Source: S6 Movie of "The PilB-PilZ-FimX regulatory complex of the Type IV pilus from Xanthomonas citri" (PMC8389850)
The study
Type IV pili are surface filaments that extend and retract, letting bacteria move over surfaces (twitching). The ATPase PilB powers extension. The authors study PilB and two cytosolic regulators, PilZ and the c-di-GMP receptor FimX, using crystal structures, binding assays, mutants and live imaging in this plant pathogen.

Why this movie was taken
It is one of four fluorescence time-lapses of strains each carrying one tagged pilus component. Here the chromosomal pilZ gene is replaced by an msfGFP-PilZ fusion in an otherwise wild-type background (label: Xac_msfGFP-PilZ_WT). Green is msfGFP-PilZ; grey is the transmitted-light image, presumably phase contrast, in which cells look dark. Single panel. Cells grow on a thin slab of KB medium solidified with agar or agarose, with 2 mM CaCl2. The printed clock (hh:mm) runs from 00:00 to 14:20; 44 frames, so about 20 min apart if evenly spaced. Some frames may be repeats. Scale bar 5 µm.

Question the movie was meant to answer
Where is PilZ found in X. citri cells during twitching, and does its position relate to how the cells move?

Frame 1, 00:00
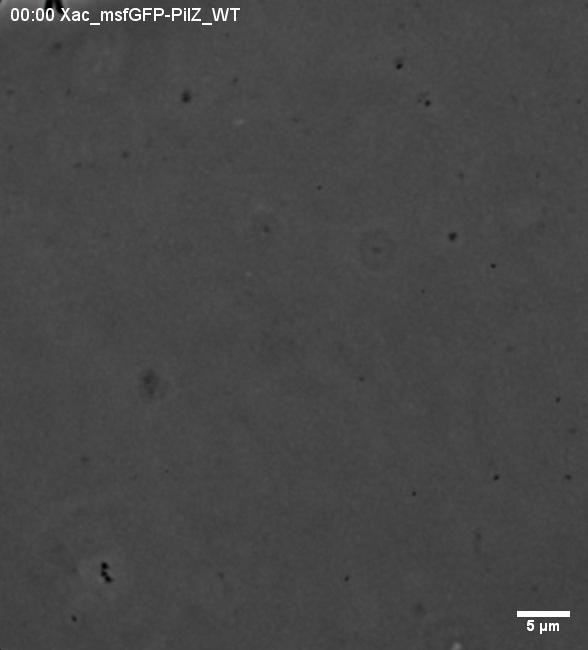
Twitching in *Xanthomonas citri* depends on type IV pili, filaments that a rod-shaped cell extends, attaches to a surface and retracts, dragging itself forward. PilB, a cytosolic ATPase at the base of the envelope-spanning machine, powers extension by driving pilin subunits into the filament; in other type IV pilus systems, retraction is driven by a separate ATPase, usually PilT. PilZ and the c-di-GMP receptor FimX are thought to act with PilB, coupling extension to this second messenger. PilZ, despite its family name, does not itself bind c-di-GMP in xanthomonads. Because msfGFP-PilZ replaces the native gene, its signal should report where the normal pool sits: spread through the cytoplasm, or gathered where PilB works, perhaps at a pole. The movie can then ask whether that position matches the direction of travel.

At 00:00 the bacteria have barely reached this patch of agar. The only convincing cells are dark, rod-like bodies at the upper-left edge, within a bright halo that probably marks the margin of a larger group just outside the view. Most scattered specks are smaller than a cell and probably belong to the slab; the lobed dark cluster at lower left is ambiguous. No msfGFP-PilZ signal is discernible yet, so neither its location nor motility can be judged. The open surface gives the cells room to spread.

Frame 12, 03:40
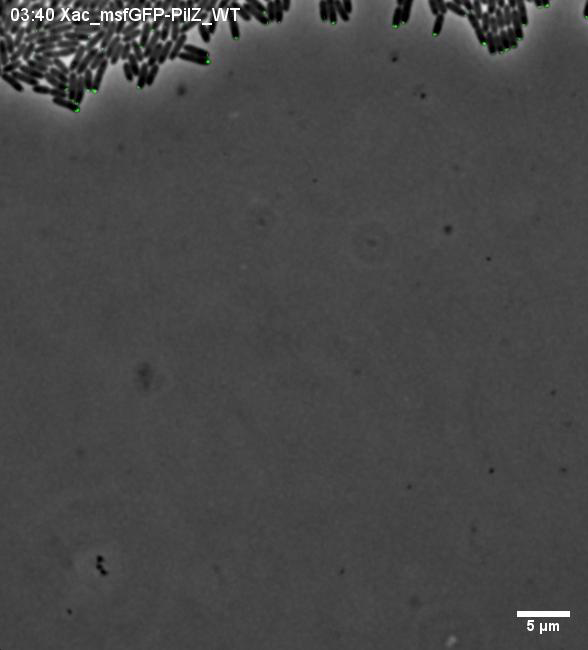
The bacteria are now spreading into the patch as a cohesive front, and the cells at its edge carry PilZ at a pole. The first msfGFP-PilZ is discernible as the margin enters, and by 03:40 it forms compact spots, mostly at the ends of edge cells facing open agar, including several neighbours in the tightly aligned raft on the right. Most interior cells show no bright spot. This fits PilZ gathering with PilB at a pilus-bearing leading pole, though neither PilB nor pili are labelled, and weaker cytoplasmic or interior pools could fall below the display threshold.

The left margin gained roughly 4 µm between 02:00 and 03:40. Twitching probably pulls edge cells outward, but division behind them could also push, and frames this sparse cannot link a spot to an individual cell's movement. The lobed cluster at lower left, ambiguous earlier, has neither grown nor fluoresced, so it is probably debris.

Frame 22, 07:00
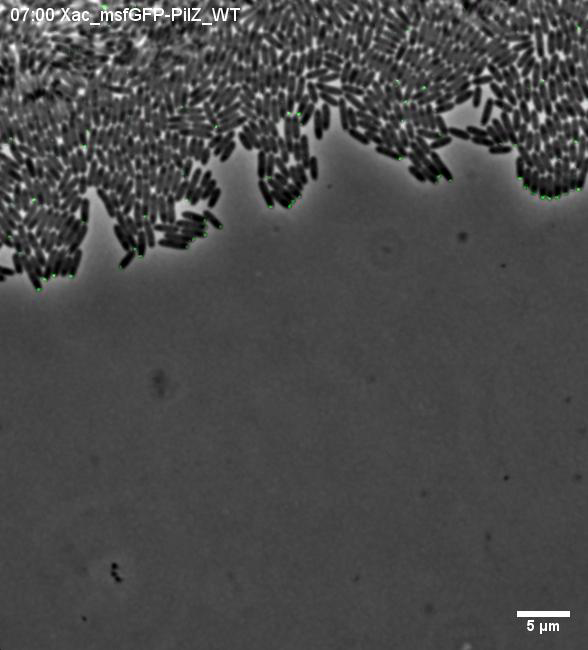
The colony is advancing in separate rafts, and PilZ stays concentrated at the outward poles of the cells leading them. Edge cells align side by side into lobes separated by notches. Along the rounded right-hand raft, nearly every neighbour carries a msfGFP-PilZ spot at its leading end, while many cells along the notches and most interior cells show none. One packet in the left half points sideways, with spots at the ends facing that gap, so PilZ polarity follows local orientation toward open agar.

The left margin gained roughly 16 µm in 3 h 20 min, faster than before. Late on, the far-left lobe pushed ahead by several micrometres while its neighbour barely advanced and its tip cells rearranged. Such uneven surges favour pilus pulling by coordinated rafts over division pressure alone. Growth still contributes: the interior has filled in and, at upper left, probably begun to stack. Whether PilZ drives advance or merely marks the pole is unresolved.

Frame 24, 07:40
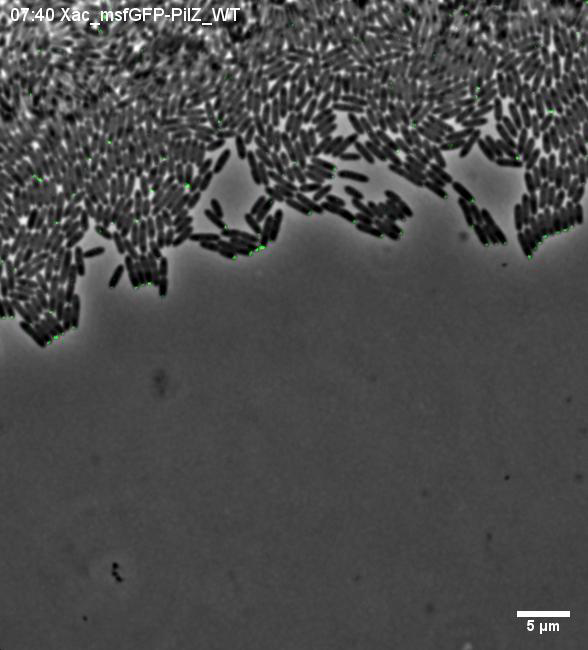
The rafts are now pulling away from the cells behind them, the strongest sign so far that type IV pili drive the spread. The slender raft left of the large right-hand one moved about 8 µm in 40 min, thinning to a narrow chain with bare agar alongside. Division would push from behind and keep the colony filled in, so it cannot easily explain this.

The sideways packet answers part of the movie's question: it moved several micrometres in the direction its PilZ-bearing poles faced, then met the neighbouring raft and enclosed open agar. Its alignment and spots persisted, so I can now match PilZ polarity to travel at group level, though not cell by cell.

Progress is uneven. In the second 20 min one corner of the right-hand raft surged about 4 µm while the far end of the same focus-lined edge gained only about 1.5 µm, so marked poles do not all advance at the same rate. A lone cell with a faint spot at its outward end at 07:00 moved about 2 µm in 40 min, but that spot was no longer visible at 07:20 or 07:40. PilZ foci may come and go between frames, and this cell cannot show whether a focus is enough for rapid movement.

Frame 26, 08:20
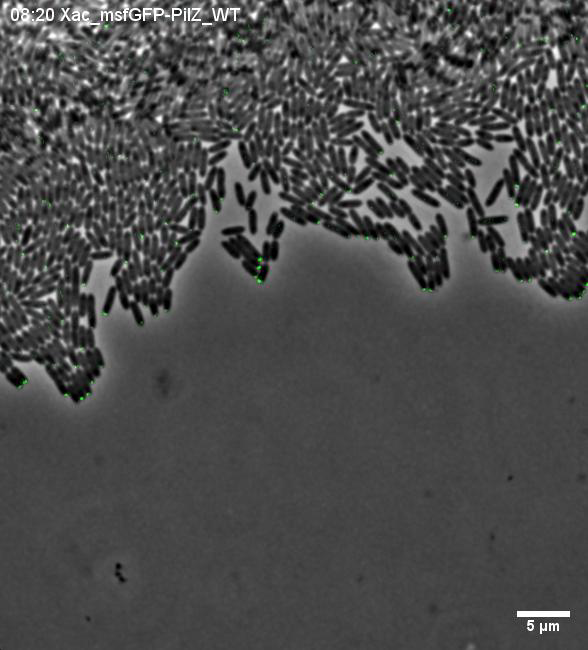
The rafts are now steering and swapping neighbours as they advance, and PilZ stays at the poles facing open agar. The central raft, which pointed obliquely at 07:40, swung outward while moving its tip about 5 µm, and msfGFP-PilZ foci sit at its new tip. The cells probably turned as a body, keeping their polarity. PilZ could also have regrouped at newly leading poles, and 20 min sampling cannot separate these.

Contacts are temporary. The formerly sideways packet broke from the lobe it had come from, reopening the enclosed agar on that side, and narrowed into a wedge with foci near its tip, still close to the raft it had met. The slender raft instead joined the large right-hand raft by 08:00, and its tip slowed to under 3 µm in 40 min. Pili may pull on neighbouring cells as well as agar, though none are visible.

The lone cell near the left lobes moved nearly 2 µm by 08:00, when a focus was again visible at its outward end, but only about 1 µm more by 08:20 with that focus brighter. Polar PilZ alone therefore does not set speed.

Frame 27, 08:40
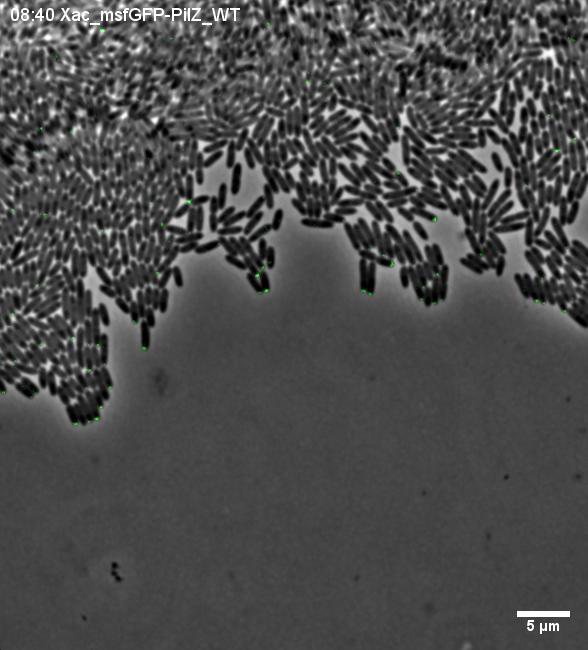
Small groups of cells are now breaking out ahead of the margin, and those gaining most carry PilZ at their leading poles. Two side-by-side cells project about 5 µm beyond where the edge lay 20 min earlier, left of the central raft, each with an msfGFP-PilZ focus at its outward end. Obliquely packed cells lined that edge before, so the pair probably turned outward as well as advanced, though I cannot trace either cell back. A single cell similarly extends the second left lobe by roughly 2 µm, so large packets are not essential for progress.

The slender raft offers the contrast: it separated from the right-hand raft, splayed sideways and gained almost nothing, and its outward ends lost their visible foci. Lost polarity may have stalled it, or different cells may now occupy its tip. The central raft, however, kept its foci yet gained only about 1 µm, so PilZ position predicts direction better than speed.

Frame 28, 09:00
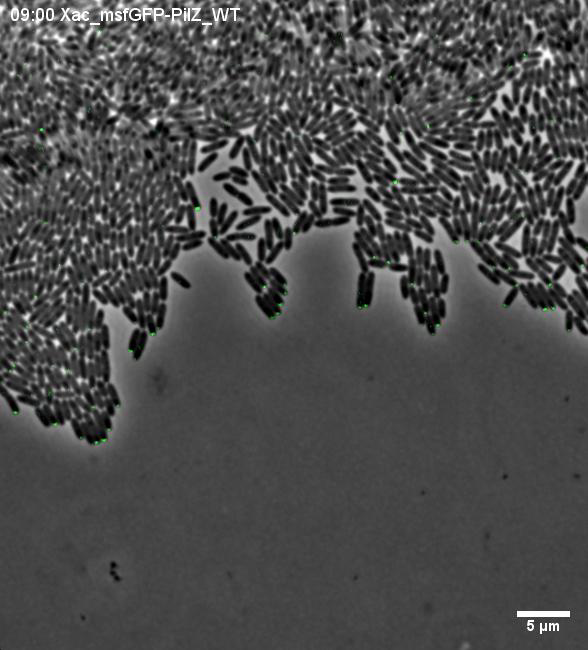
The margin now advances mainly where cells point outward with PilZ at the leading pole, and a stalled raft has resumed moving. The central raft, which gained only about 1 µm last interval while keeping its msfGFP-PilZ foci, lengthened by almost 3 µm and narrowed. A slow spell therefore need not mean lost polarity; PilZ may mark a pole ready for pilus activity, with traction depending on other factors.

The two-cell group beside it moved about 1.5 µm and kept both outward foci. These are probably the same two cells, the closest the movie has come to linking PilZ and travel in individuals. The wedge to their left gained roughly 2.5 µm as it broadened, with several outward foci.

The edge barely moved where cells lie parallel to it. Across the bay between the two-cell group and the central raft, such cells lie end to end with foci where neighbouring cells meet, not toward the open agar, so pili there would probably pull along the edge; those between the two-cell group and the wedge show few foci. Near the second left lobe, a cell without a visible focus turned and separated but hardly advanced. The slender raft has lost its distinct shape and reconnected with the right-hand raft.

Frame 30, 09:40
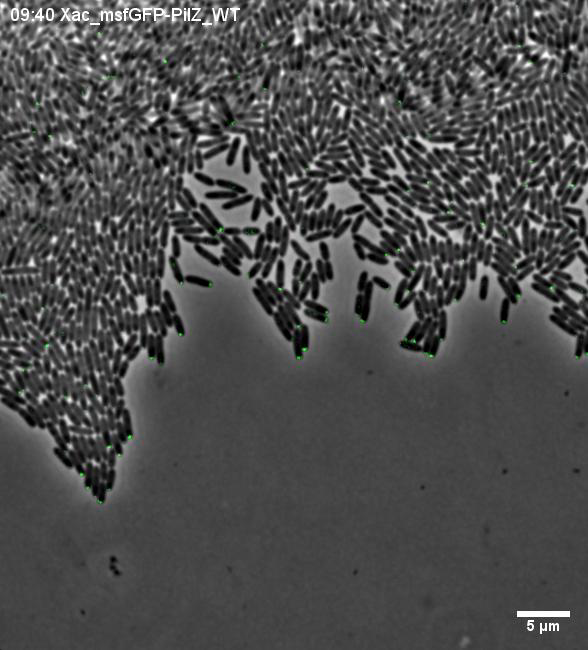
PilZ foci now appear to follow individual cells and small groups that leave the colony, and one may have formed just as its cell set off. Near the second left lobe, the detached cell without a focus at 09:00 (probably the same one) shows msfGFP-PilZ at its sideways-facing end by 09:20, then moves roughly 1 µm that way. This would fit PilZ gathering at a pole before pili pull from it, though an undetectably faint focus could have been there already. On the right, another cell broke free and kept its focus at the leading end, gaining about 2 µm.

The wedge nearly pinched off from the cells behind it by 09:20 and moved about 5 µm outward in 40 min with foci at its leading ends, as expected of a group pulling itself. Followers rejoined it by 09:40.

The far-left lobe advanced about 6 µm, steadily, tapering from a blunt end to a point with foci at its tip and flanks while the notch beside it closed. The central raft gained nearly 2 µm, then stalled and splayed with foci still present, so differently directed pulls may cancel. The two-cell group is now a detached cluster of about four, probably through division and by gaining a neighbour.

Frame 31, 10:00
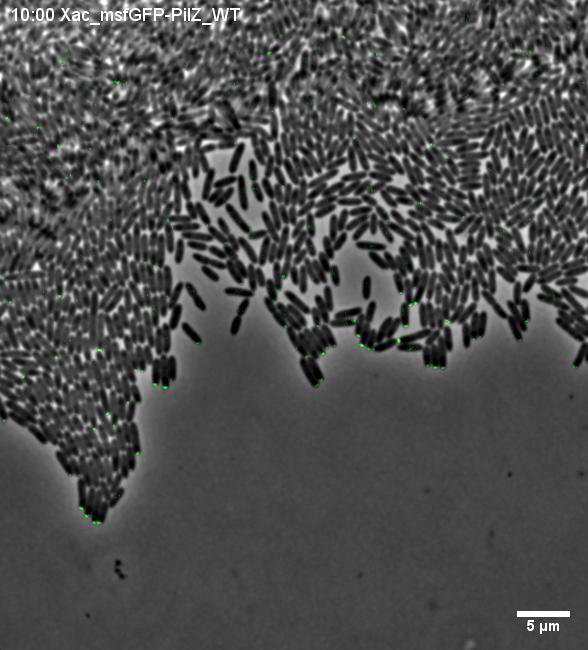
PilZ-marked cells are now regrouping into new fronts, and polarity again predicts direction. Beside the wedge, two side-by-side cells (probably the same pair) carried msfGFP-PilZ at their sideways ends at 09:40. They then moved about 2.5 µm that way, allowing for slight image drift, until they met the small detached cluster. One still shows a focus at its leading end. The cluster gained about 2 µm with foci along its open-agar side and now bridges the wedge and central raft, closing off bare agar. One cell without a focus stayed behind. Recruitment as well as division therefore explains its growth.

The far-left lobe, second lobe and wedge each gained roughly 2 µm with foci at their tips. The central raft realigned into a row of outward-facing foci but gained under 1 µm.

There is a counterexample: an end-to-end pair without visible foci now lies about 5 µm beyond the former edge left of the wedge. Foci may be transient between frames, or neighbours may have moved these cells.

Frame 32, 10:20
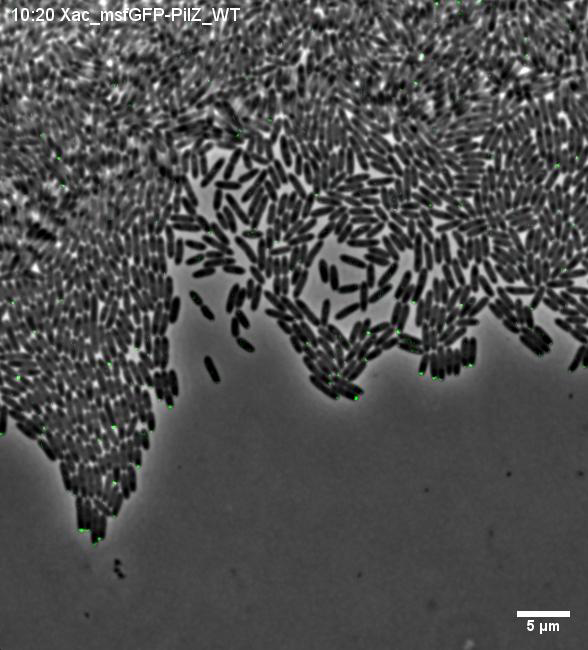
The advancing groups are fusing and redirecting one another. The small cluster that bridged the gap beside the wedge has now closed against it, and the wedge's tip has swung toward that side, shifting about 4 µm sideways but only 1 µm outward. Its strongest msfGFP-PilZ focus sits at the newly leading end, so polarity and heading changed together. Pili pulling between cells could draw the groups together, although steric alignment on contact could also turn the tip.

Cells without clear foci are scattering into the enclosed agar in mixed directions. The central raft has broadened into a row of about seven cells, gaining only about 1 µm with foci on just some of them; the two left lobes advanced roughly 2 µm.

One isolated cell left of the wedge probably travelled about 4 µm along its long axis, having just left the flank of the second lobe. At 10:00 what is probably the same cell had a faint focus at its outward end, and it moved that way, although no focus is visible at 10:20. With no neighbour touching it, pushing is an unlikely explanation here, so this is a single cell moving toward its marked pole, with PilZ that may be focused only part of the time.

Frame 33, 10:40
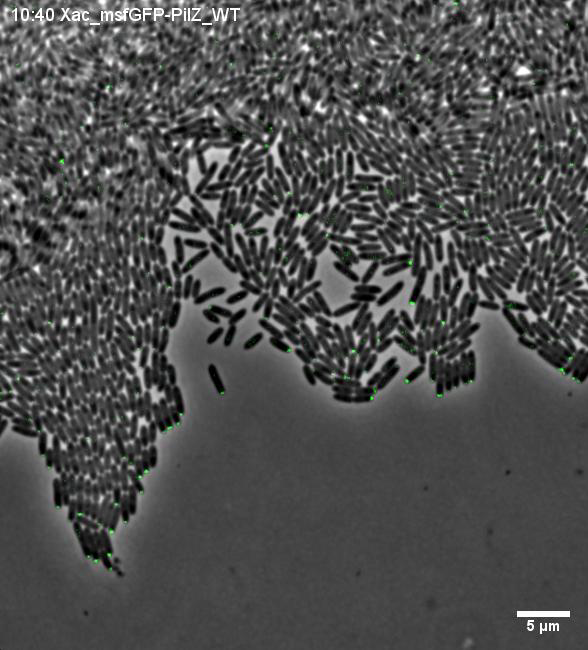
PilZ is visible again at the leading pole of the isolated cell left of the wedge, after showing no focus there at 10:20. Probably the same cell, it moved about 1 µm outward along its long axis, slower than before, with a msfGFP-PilZ focus now at its front. Its PilZ may focus intermittently, or the focus may have dipped below the display threshold, so an unmarked pole does not prove PilZ was absent.

The wedge kept turning rather than advancing. Its outermost cells now lie parallel to the margin, with foci at the ends facing the central raft, and it gained almost nothing outward. Sideways polarity thus again accompanies sideways rearrangement. Where foci point outward, groups progressed: the central raft resumed, gaining about 1.5 µm as it narrowed, and both left lobes gained roughly 2–3 µm. The far-left tip bent as it met the probable debris, perhaps through contact or uneven pulling.

Small cells beside the wedge remain mixed in direction, mostly without clear foci.

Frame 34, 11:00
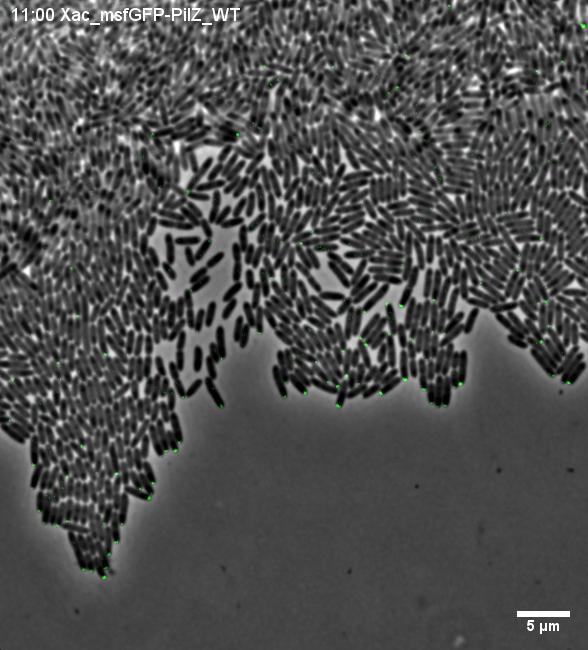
The loose cells beside the wedge have switched from scattered orientations to a stream heading for open agar, filling the gap beside the second lobe. Many now lie roughly lengthwise along the outward direction, and their leading edge reaches the formerly isolated cell, about 5 µm beyond the cluster's previous limit. The lobe's loosening flank probably contributed cells too. Thin packing with bare agar left behind argues against simple growth pressure. Few show clear msfGFP-PilZ foci, so contact alignment or briefly focused PilZ may guide them.

The probable isolated cell kept its front focus and moved about 1.5 µm along its axis, allowing for drift, strengthening the single-cell link.

The wedge's sideways phase was reversible: outward-pointing cells with foci at their open-agar ends replaced much of its parallel edge. It broadened but gained only about 1 µm. The second lobe gained about 2 µm, and cells with foci at their sideways ends project from the far-left lobe's flank.

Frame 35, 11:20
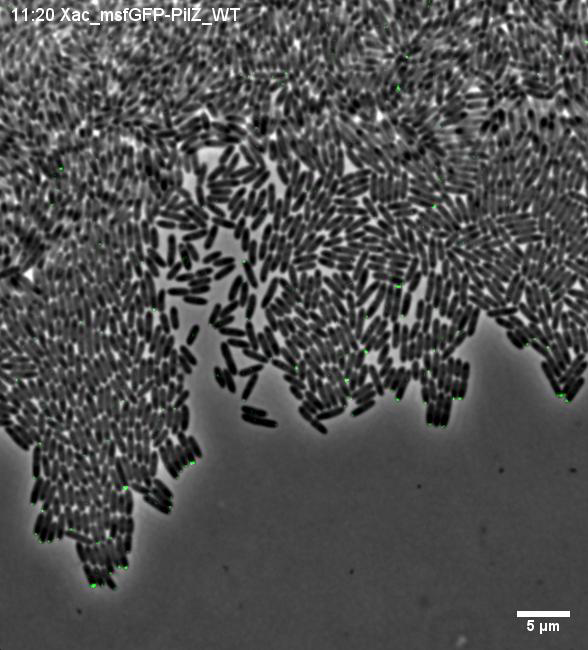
The loose stream beside the wedge has lost its common heading within 20 min, so its alignment at 11:00 was transient. Its cells have swung toward the wedge, several now touching its flank, and bare agar has reopened beside the second lobe. Growth pressure would not readily open such a gap; pilus pulling between cells or on agar could. Two side-by-side cells now lie outermost, nearly parallel to the margin, without clear foci. One may be the formerly isolated cell, turned sideways, but I cannot trace it.

The wedge gained roughly 2–3 µm, yet its outermost cells lost clear msfGFP-PilZ foci while several brighter ones lie behind them. Focused PilZ is therefore neither confined to the edge nor always visible where the group advances; followers may also pull or push.

Elsewhere polarity still matches travel: the central raft and the right-hand raft's tip each gained nearly 2 µm with leading foci. The far-left tip gained only about 1 µm despite its foci.

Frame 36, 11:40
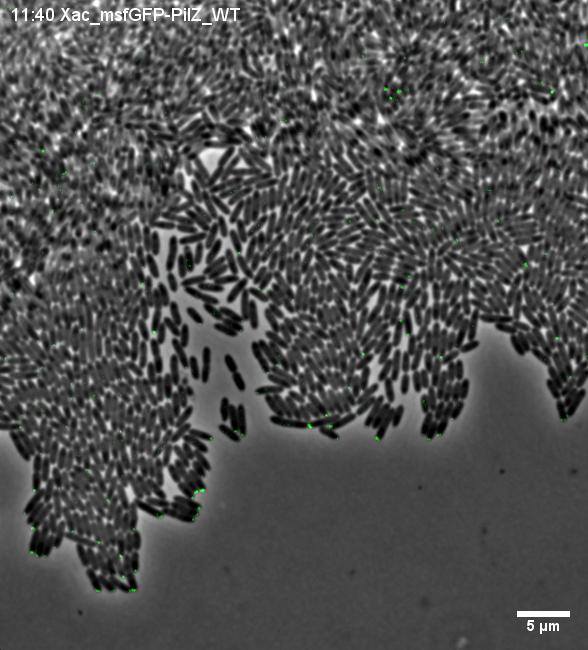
The margin is again moving fastest where PilZ-marked poles face open agar, while the wedge has turned its outer cells across its path. A small packet between wedge and central raft advanced nearly 4 µm with a msfGFP-PilZ focus at its tip in both frames. The second lobe and the packet on the far-left lobe's flank each moved roughly 2.5 µm, outward and sideways respectively, following their foci.

The wedge gained almost nothing. Long cells now lie end to end along its edge, with foci where neighbouring ends meet. Such poles would probably pull on neighbours or along the edge. One long cell may have come from the former outermost pair, but I cannot trace it.

The loose stream has also reversed: bare agar separates it from much of the wedge's flank, and a cluster of about four mostly outward-pointing cells carries foci near its leading end. Contacts thus stay brief.

The far-left tip kept foci but barely advanced, so PilZ still predicts direction better than speed.

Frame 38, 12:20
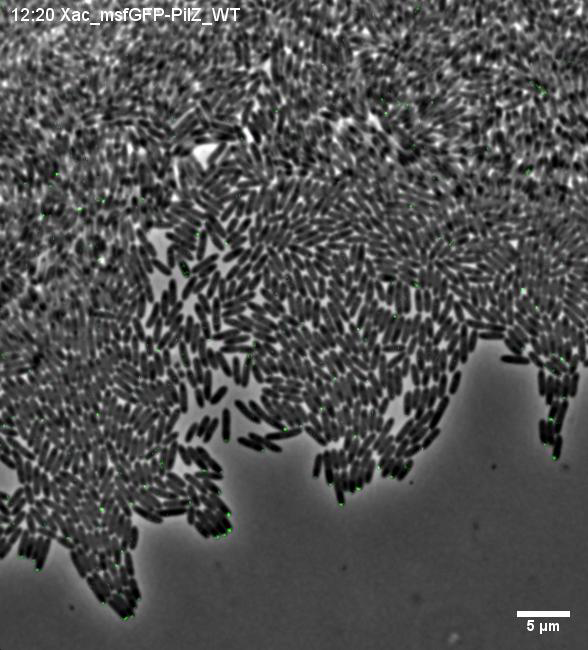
The front has reorganised around the small packet that led last time, and most of its PilZ-marked tips are gaining ground again. That packet moved outward about 6 µm over 40 min, faster in the second half, with msfGFP-PilZ foci on several leading ends. It broadened as the wedge joined behind it in an outward-pointing column. At 12:00 cells still lay along much of the wedge's edge, with foci where their ends met; by 12:20 outward-pointing cells had replaced those next to the packet, and the rest trailed behind as a chain toward the loose cells. Outward traction by the packet may have realigned its followers, though pushing from behind could contribute.

The central raft advanced about 4 µm while its tip swung toward this packet, perhaps by cell-to-cell pulling. The right-hand raft's tip also gained about 4 µm, thinning to a narrow chain with a focus at its leading end. The far-left tip, stalled at 11:40 despite its foci, resumed with about 3 µm and tapered, again suggesting that focused PilZ can persist through pauses.

Beside the wedge, the four-cell cluster lost its outward alignment, and the agar behind it partly filled with cells in mixed orientations, mostly without clear foci.

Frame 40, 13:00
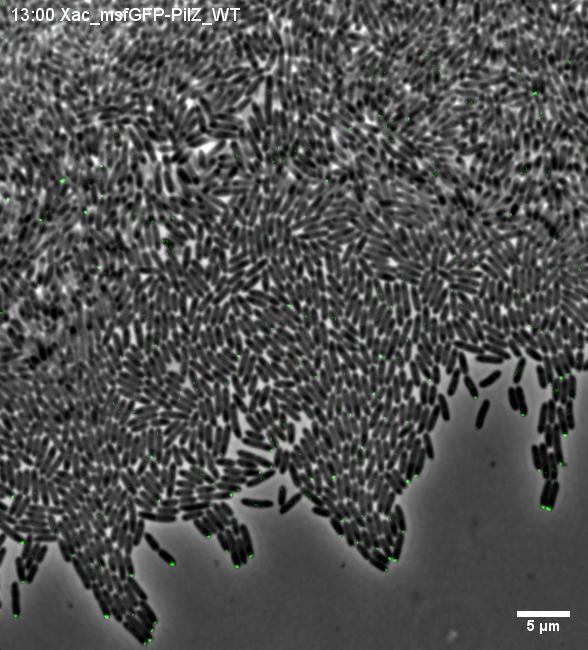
The PilZ-marked packets have merged into one advancing wedge, and sideways-pointing cells are closing the gap beside it. The leading packet and central raft joined by 12:40, erasing the bare agar between them. Their shared tip moved outward about 6 µm in 40 min, at a fairly even pace, with msfGFP-PilZ foci near its leading ends. Side-by-side alignment may let their pili pull together.

Between this wedge and the second lobe, the loose cells packed in. By 13:00 a band of cells nearly parallel to the margin bridges the two, several with foci at the ends facing the wedge, as expected if pili drew them that way. Growth could also have helped fill the space.

The right-hand tip gained about 5 µm and the far-left tip about 3 µm, both with leading foci. Beside the far-left lobe, what is probably the same focus-bearing cell moved nearly 2 µm toward its marked end and now appears as an end-to-end pair, perhaps dividing. Cells also scattered into the notch left of the right-hand raft; the farthest shows no clear focus.

